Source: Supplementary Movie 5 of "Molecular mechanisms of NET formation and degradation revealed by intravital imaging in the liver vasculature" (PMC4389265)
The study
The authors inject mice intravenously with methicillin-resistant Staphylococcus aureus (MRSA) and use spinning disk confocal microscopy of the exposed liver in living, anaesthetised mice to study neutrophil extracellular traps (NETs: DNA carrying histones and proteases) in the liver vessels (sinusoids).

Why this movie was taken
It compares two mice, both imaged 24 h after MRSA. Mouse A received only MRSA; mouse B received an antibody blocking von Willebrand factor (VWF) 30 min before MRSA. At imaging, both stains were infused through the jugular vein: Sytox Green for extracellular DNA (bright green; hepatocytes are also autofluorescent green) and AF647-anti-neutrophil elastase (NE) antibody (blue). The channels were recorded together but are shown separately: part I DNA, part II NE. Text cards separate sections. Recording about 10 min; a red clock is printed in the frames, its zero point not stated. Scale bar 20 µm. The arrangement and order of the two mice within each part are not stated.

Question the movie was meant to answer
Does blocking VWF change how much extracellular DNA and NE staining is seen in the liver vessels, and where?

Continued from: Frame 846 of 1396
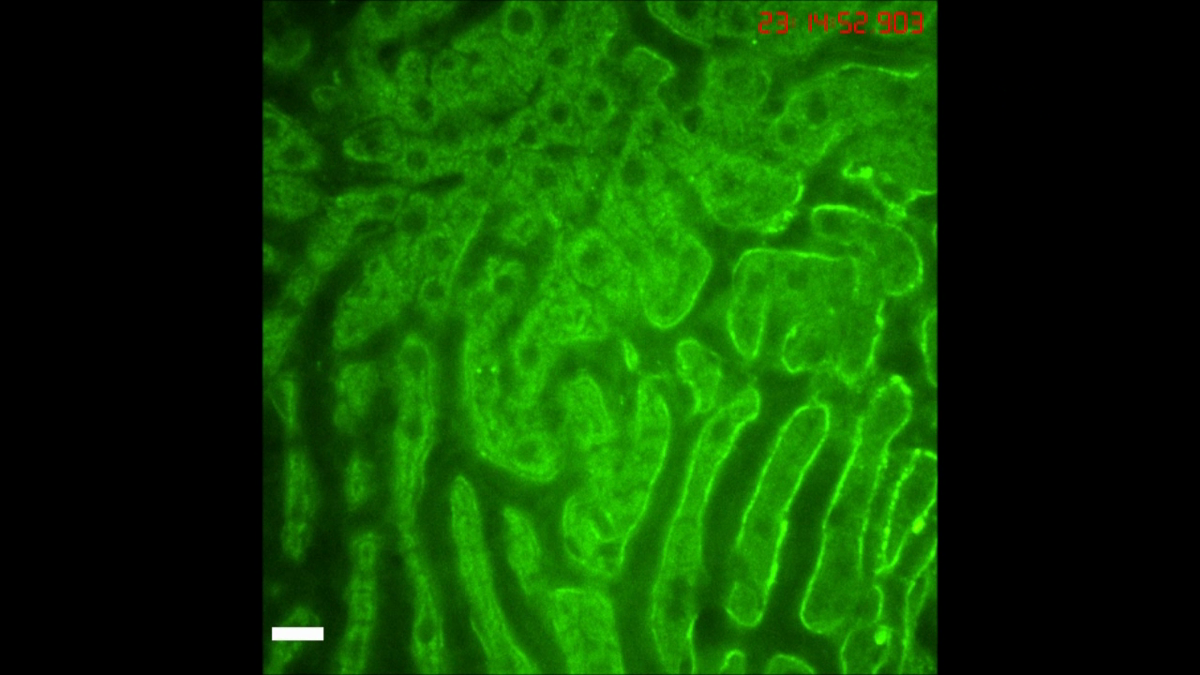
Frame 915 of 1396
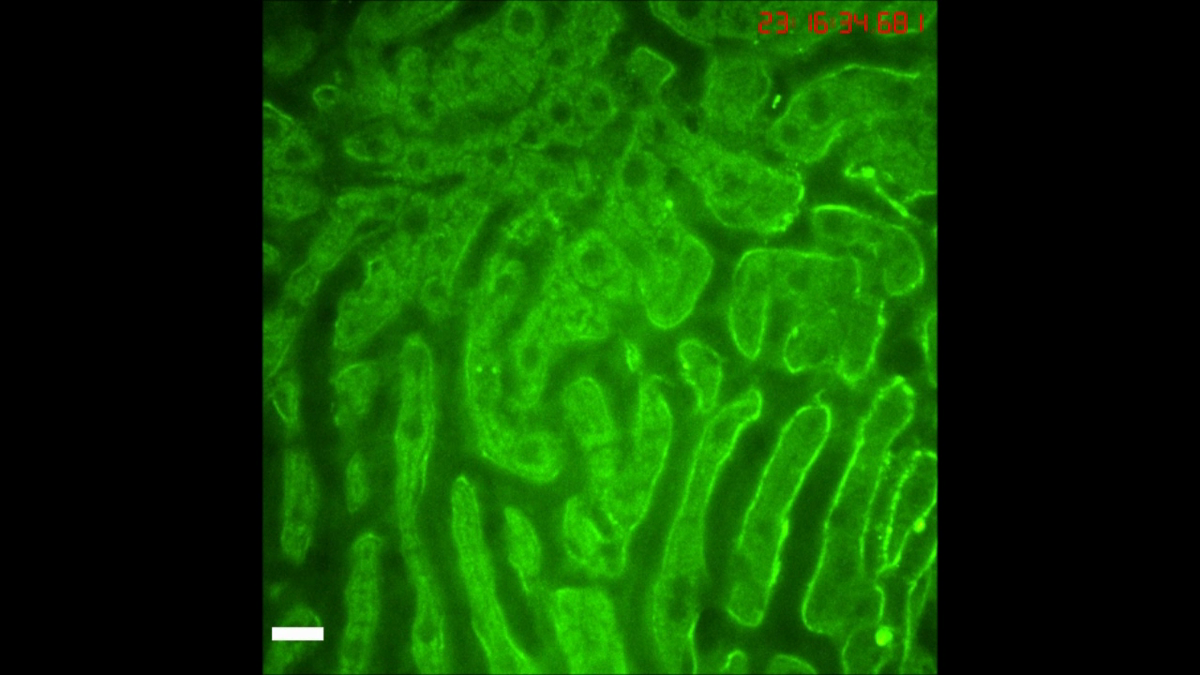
Mouse B's sinusoids stay perfused and sparsely stained over the next 100 s: no granular, vessel-filling plug builds up, although Sytox has been present long enough to light one. The thin lining persists, still strongest on the side that stained first, and even strengthens slightly. About three minutes after dye arrival, when mouse A's lining had already lost some 40% of its contrast, mouse B's has lost none. Slower or continuing dye delivery could explain this, and a thin DNA coat remains possible. On the late side, tissue and lumen haze climbs to nearly match the other side, so dye has probably reached both and delay alone does not explain the fainter lining there, though depth may.

A few beaded wall segments and compact bodies hold position, so some attached DNA or dead cells probably remain despite blockade. Small bright bodies also appear briefly in sinusoids, including a rod about 6 µm long at the end. One, 2–3 µm across, appears abruptly beside a plate about 48 s in and stays put for the remaining 54 s, as if DNA-bearing debris or a cell fragment had lodged.

Less dense DNA fits a VWF anchor; NE is needed next.

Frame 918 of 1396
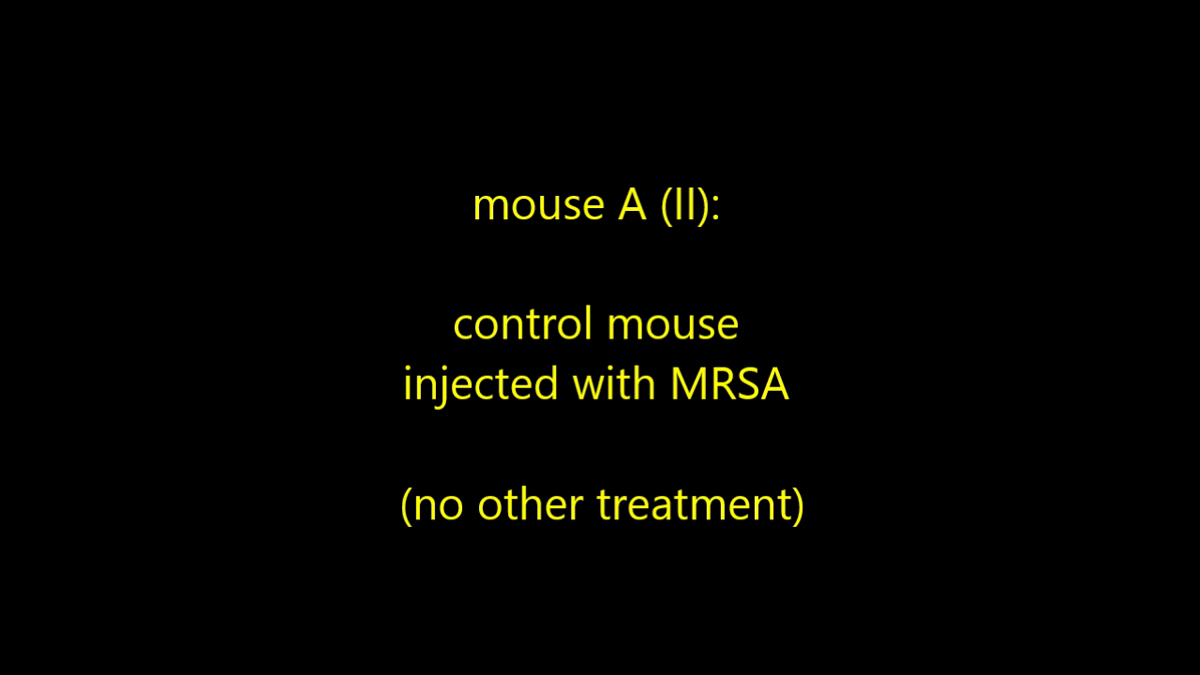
No tissue is in view, so neither liver shows a change here. The card returns to mouse A, infected with MRSA and otherwise untreated, for the NE part, in the same control-first order as the DNA sections.

Because NE was recorded together with DNA, this channel can test what mouse A's deposits were made of. Neutrophils carry NE in granules, and it binds chromatin during NET formation, so NE on the granular plug and clusters that stayed bright with Sytox would favour NETs over chromatin from other dying cells. If the smooth lining was only loosely held dye, it should carry little NE; NE along it would instead revive the idea of a thin NET coat on the walls.

The antibody probably cannot enter intact neutrophils, so compact cell-sized signals would more likely be surface NE or damaged cells. Kupffer cells may also take up antibody, so NE signal alone will not prove a NET.

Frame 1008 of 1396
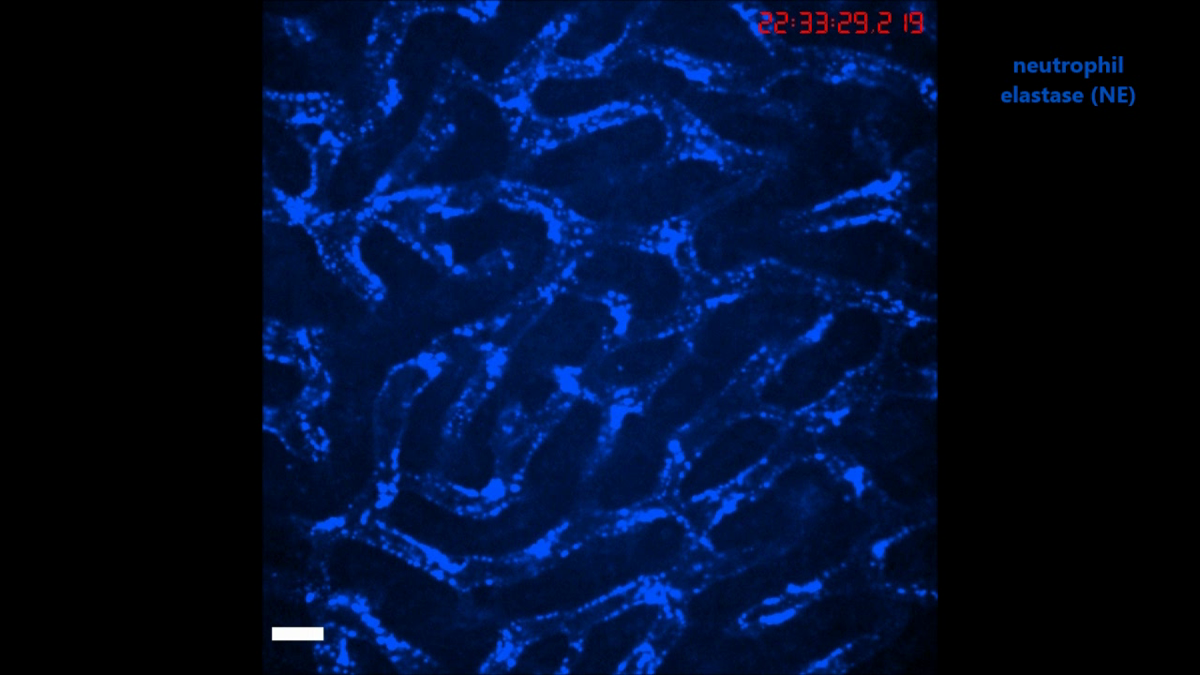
Mouse A's sinusoids carry NE-antibody signal along much of the vessel network after a day of infection, while the hepatocyte plates stay nearly dark, so the signal sits at or near the blood-facing surface. Rows of beads about 1–2 µm wide flank darker lumens in many segments. Denser patches, roughly 5–20 µm long, gather along walls and at branch points.

This distribution fits NE shed by neutrophils and held on the endothelium, and reaches well beyond the regions where dense DNA was most obvious. NE might outlast the DNA it came with, or bind walls independently.

However, separate beads also fit antibody taken up into vesicles by sinusoidal endothelium, and the larger patches could be Kupffer cells or neutrophils. Without a DNA overlay, NET identity remains unproven. I was too quick to expect little NE along the lining: a thin NET coat is plausible again, although the beads do not match its smoothness. This single tissue view cannot show when the signal appeared; mouse B is the needed comparison.

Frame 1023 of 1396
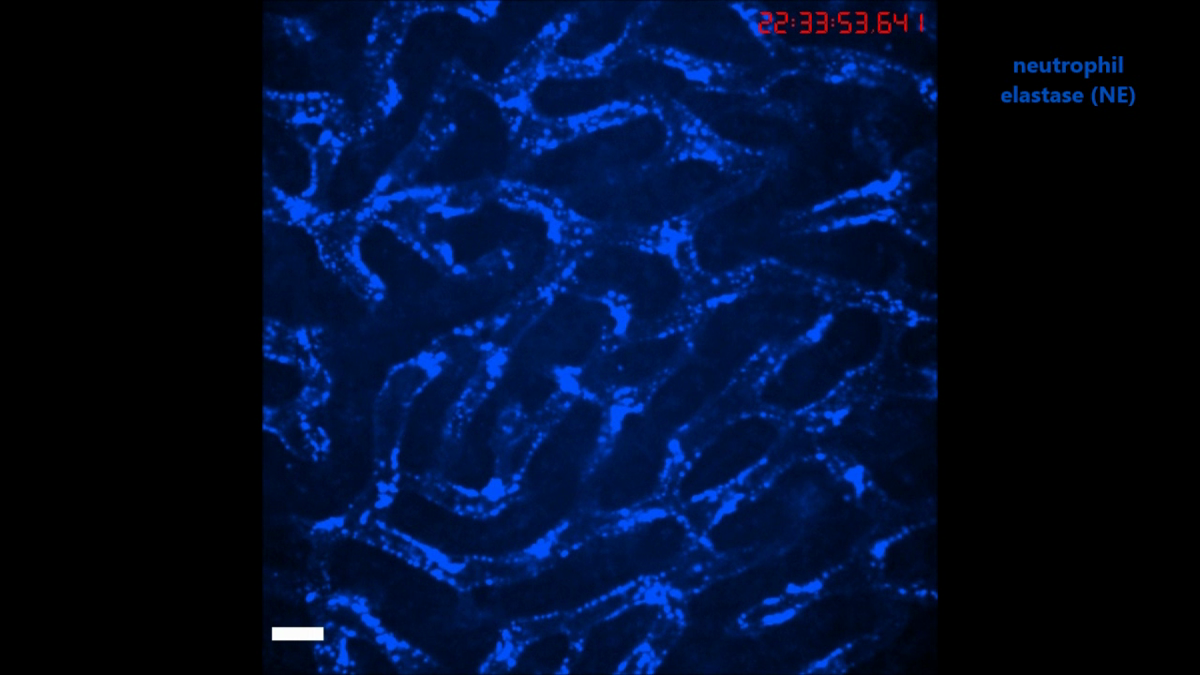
Mouse A's sinusoids hold their NE-antibody signal almost unchanged for 24 s: the beads along the walls and the denser patches at branch points stay in register, with no clear gain or loss. The bound material is therefore resisting blood flow rather than drifting with it, and no burst of NE release is visible. That fits NE anchored to the endothelium, but antibody-filled endothelial vesicles or sessile Kupffer cells would stay put too, and slowly crawling neutrophils might move only a few micrometres in this time.

The dense patches, including those beside branch points, keep their outlines, so nothing here shows a living cell shifting its processes or loose NE-bearing material bending in flow. The brightest patches look saturated, so further antibody binding there could go unseen.

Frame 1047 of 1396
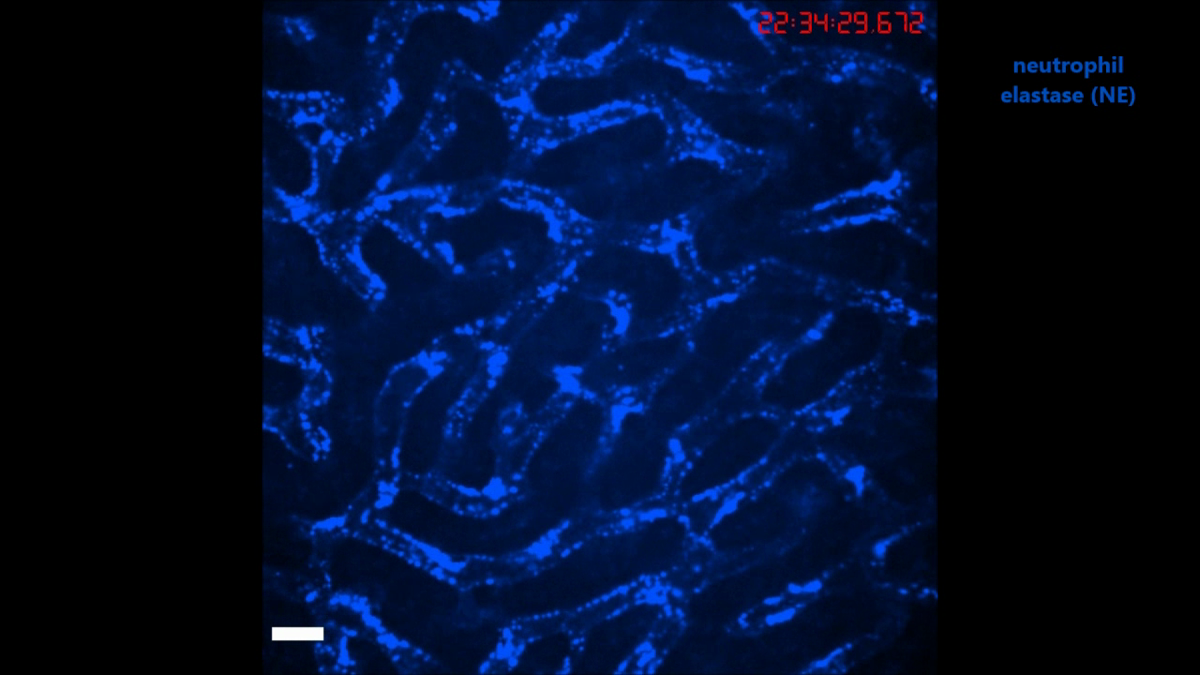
Mouse A's sinusoids hold their NE-antibody signal through another 36 s. Within about 6 s the wall beads blur out across much of the field while other NE-positive segments sharpen, and about 30 s later the original beads and patches return almost exactly. That reversal is a focus excursion, not NE being lost and redeposited.

The second depth adds something: most dense patches, at branch points and along the long curved sinusoid, remain bright at both levels, whereas few of the small beads do. The patches therefore have more depth, as expected for cell-sized bodies such as Kupffer cells or lodged neutrophils, or for thick NE-bearing clumps.

The printed clock shows that this is the same excursion seen in mouse A's DNA section, ending just as Sytox arrived. NE antibody was therefore already bound before the DNA stain appeared, and NE did not surge as the vessels lit up, supporting dye delivery over sudden NET release.

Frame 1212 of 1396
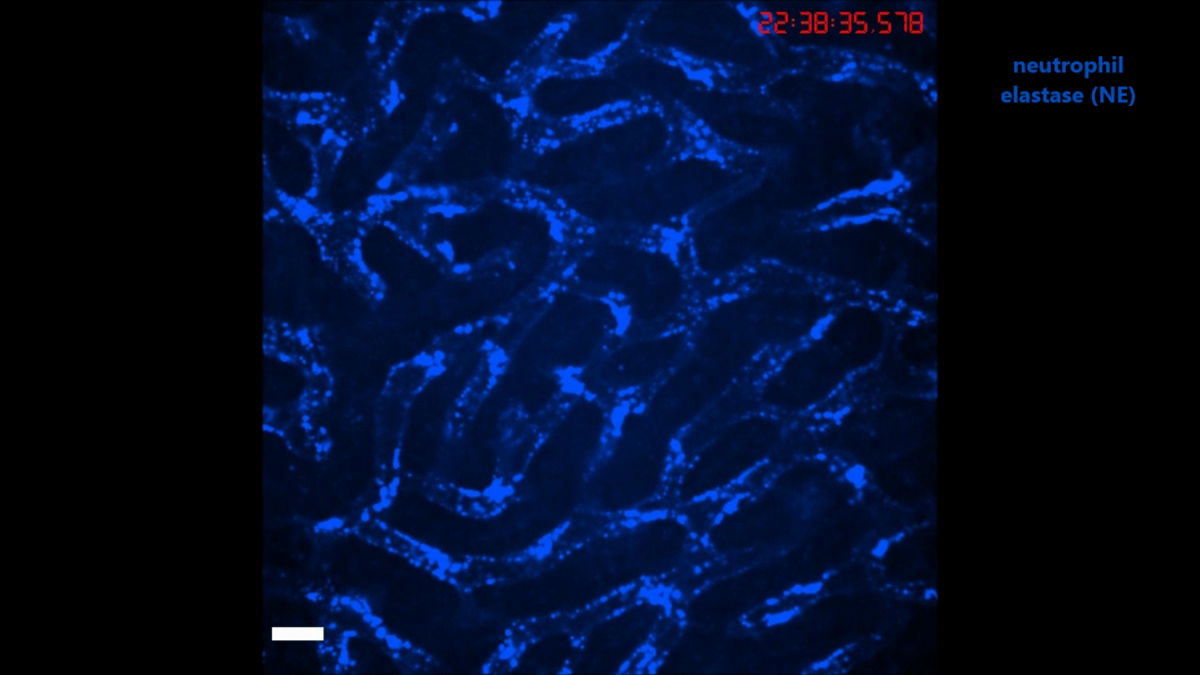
Mouse A's sinusoids keep most of their bound NE-antibody signal through four minutes of flow: the dense patches stay at the same walls and branch points, and most bead rows persist. Crawling neutrophils typically cover many micrometres in that time, so these patches are more likely sessile Kupffer cells, firmly lodged neutrophils or anchored NE-rich clumps. Signal drifts down slightly rather than up, so there is no sign of new NE release or continuing antibody uptake, although saturated patches could hide a small gain.

A few bead rows gradually fade while faint vessel edges emerge elsewhere. Gains and losses together fit slow focus drift better than NE detaching, though local loss is possible.

By the printed clock, this is the interval in which the smooth Sytox lining lost nearly half its contrast; the NE beads lost only about a tenth, so NE antibody is held more firmly than that dye. NE also lies along the DNA-stained walls about four times as often as elsewhere, yet the largest DNA plug is only partly NE-positive and its brightest mass nearly lacks it. NE may persist on the wall without much DNA, or the antibody may be inside endothelial vesicles; stability cannot separate these, nor identify VWF as the anchor.

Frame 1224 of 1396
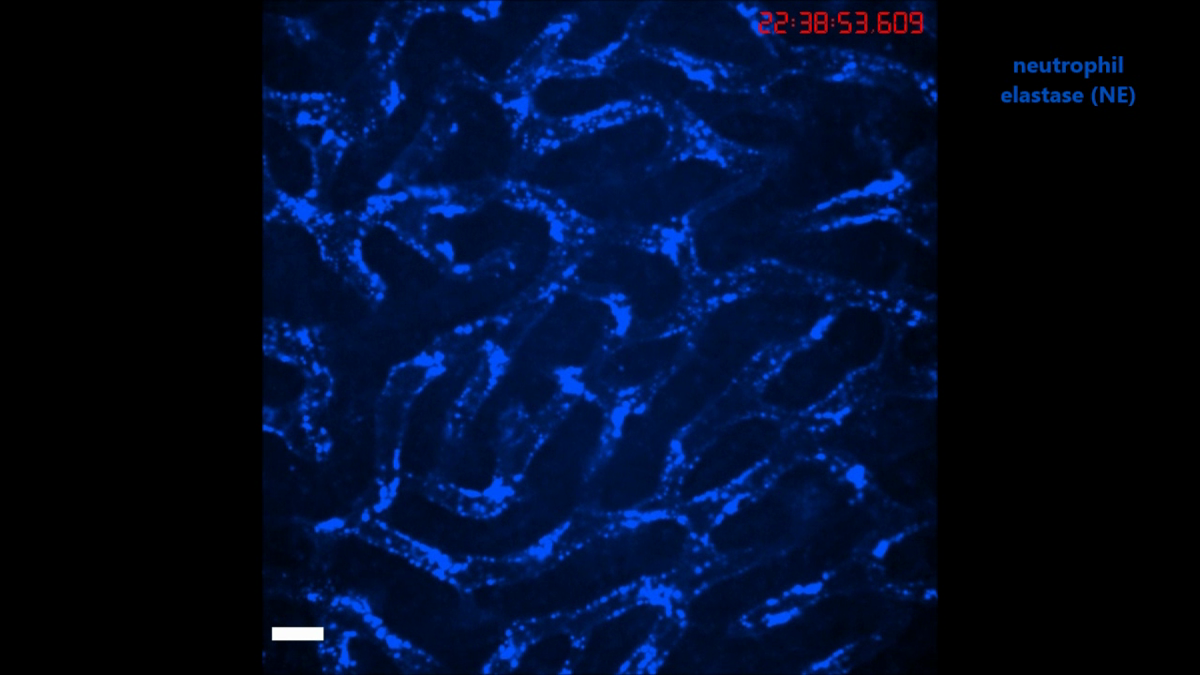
Mouse A's sinusoids show no real change in bound NE over these 18 s: the wall beads and the dense patches at branch points keep their positions, shapes and approximate brightness. Nothing slides along the walls or leaves with the blood.

The steadiness supports focus drift for the slow mixed gains and losses I described over the previous four minutes, though it is too short to exclude gradual detachment. It leaves mouse A's baseline as a persistent, widespread NE signal along the vessels.

Mouse B can now help separate the sources. If VWF anchors NE-bearing material, its beads and patches should be scarcer. Similar patches with fewer beads would suggest cells such as Kupffer cells or lodged neutrophils, while an unchanged pattern would favour antibody uptake or VWF-independent binding.

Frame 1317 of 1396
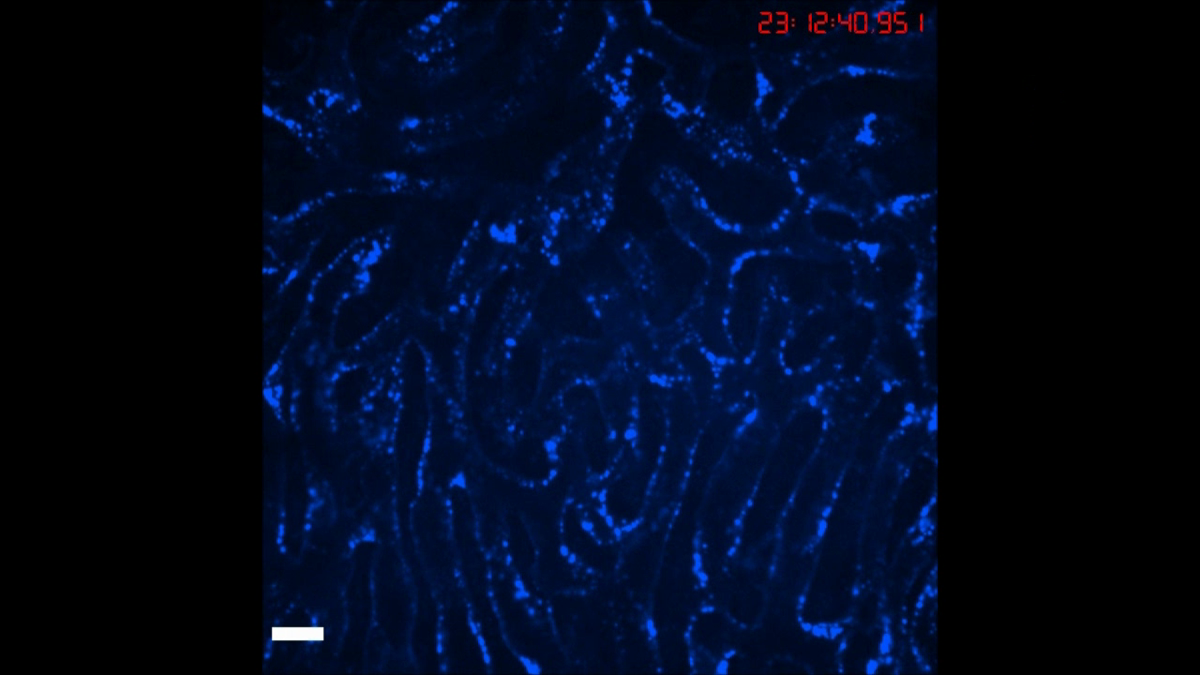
Mouse B's sinusoids still carry NE-antibody signal a day after MRSA despite VWF blockade, but fewer and smaller dense patches interrupt it than in mouse A. Fine beads line most vessels in thin rows, many outlining dark hepatocyte plates, while clumps about 5–15 µm across remain at some walls and branch points. Bright NE signal covers about 5% of the field, against 12–16% in mouse A, and patches larger than 50 µm² number about 8, against nearly 40.

The effect therefore looks like a clear reduction, strongest for the dense material, consistent with VWF helping bulky NE-bearing deposits build up or stay. The persistent beads probably reflect VWF-independent binding, endothelial uptake of antibody or incomplete blockade. Fewer patches could also mean fewer Kupffer cells or lodged neutrophils in this lobule region, and depth or antibody dose may differ between mice; a review of this model reports that blocking VWF did not change neutrophil recruitment (PMC7738460).

NE antibody across the whole field shows that blood reached both sides, including the side with faint Sytox lining.

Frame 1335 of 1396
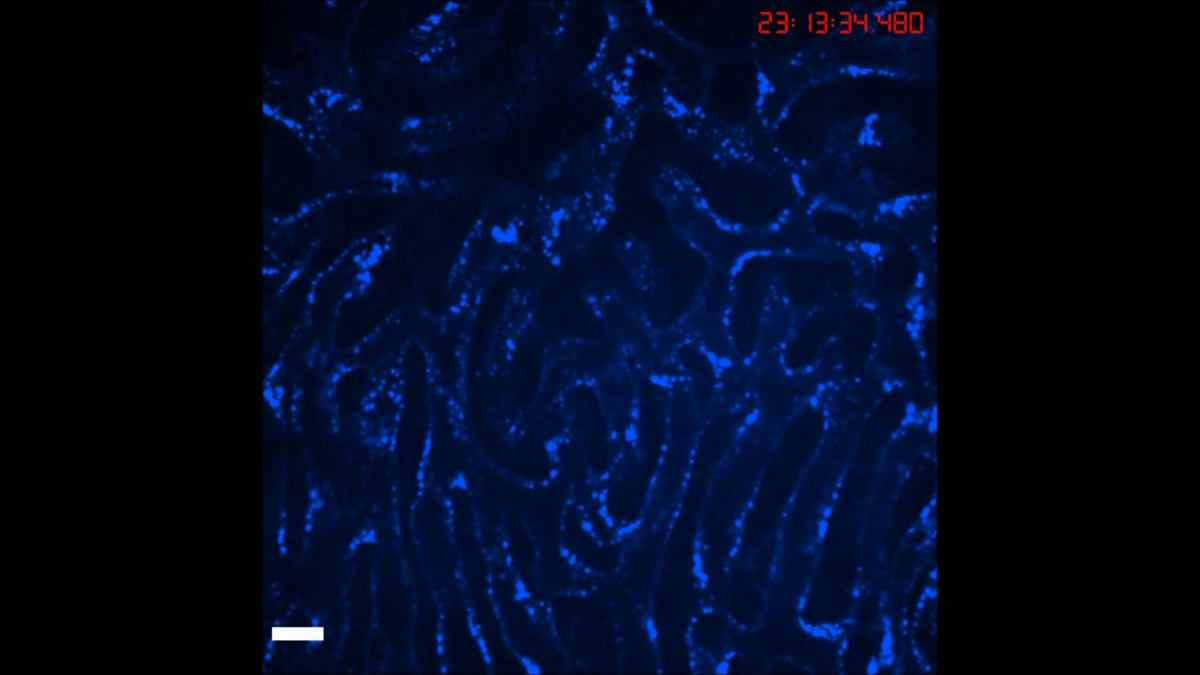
Mouse B's sinusoids keep their NE-antibody beads and most dense patches in place over about 54 s, with no burst of new NE and no dense deposits building up. What changes is the space between the beads. From about 42 s into the interval, a faint, smooth haze spreads through many channels, leaving the hepatocyte plates as sharper dark shapes. This is probably labelled antibody in the plasma, perhaps from further infusion: by the printed clock, it starts just as Sytox begins to light this mouse's vessels, whereas mouse A's NE background did not rise when its dye came. The beads do not brighten with the haze, so most available sites may already be occupied, or too little time has passed for more binding.

A few patches loosen into separate granules or dim while their neighbours stay sharp, which fits a slight depth change better than NE detaching; that shift could also reveal some of the haze.

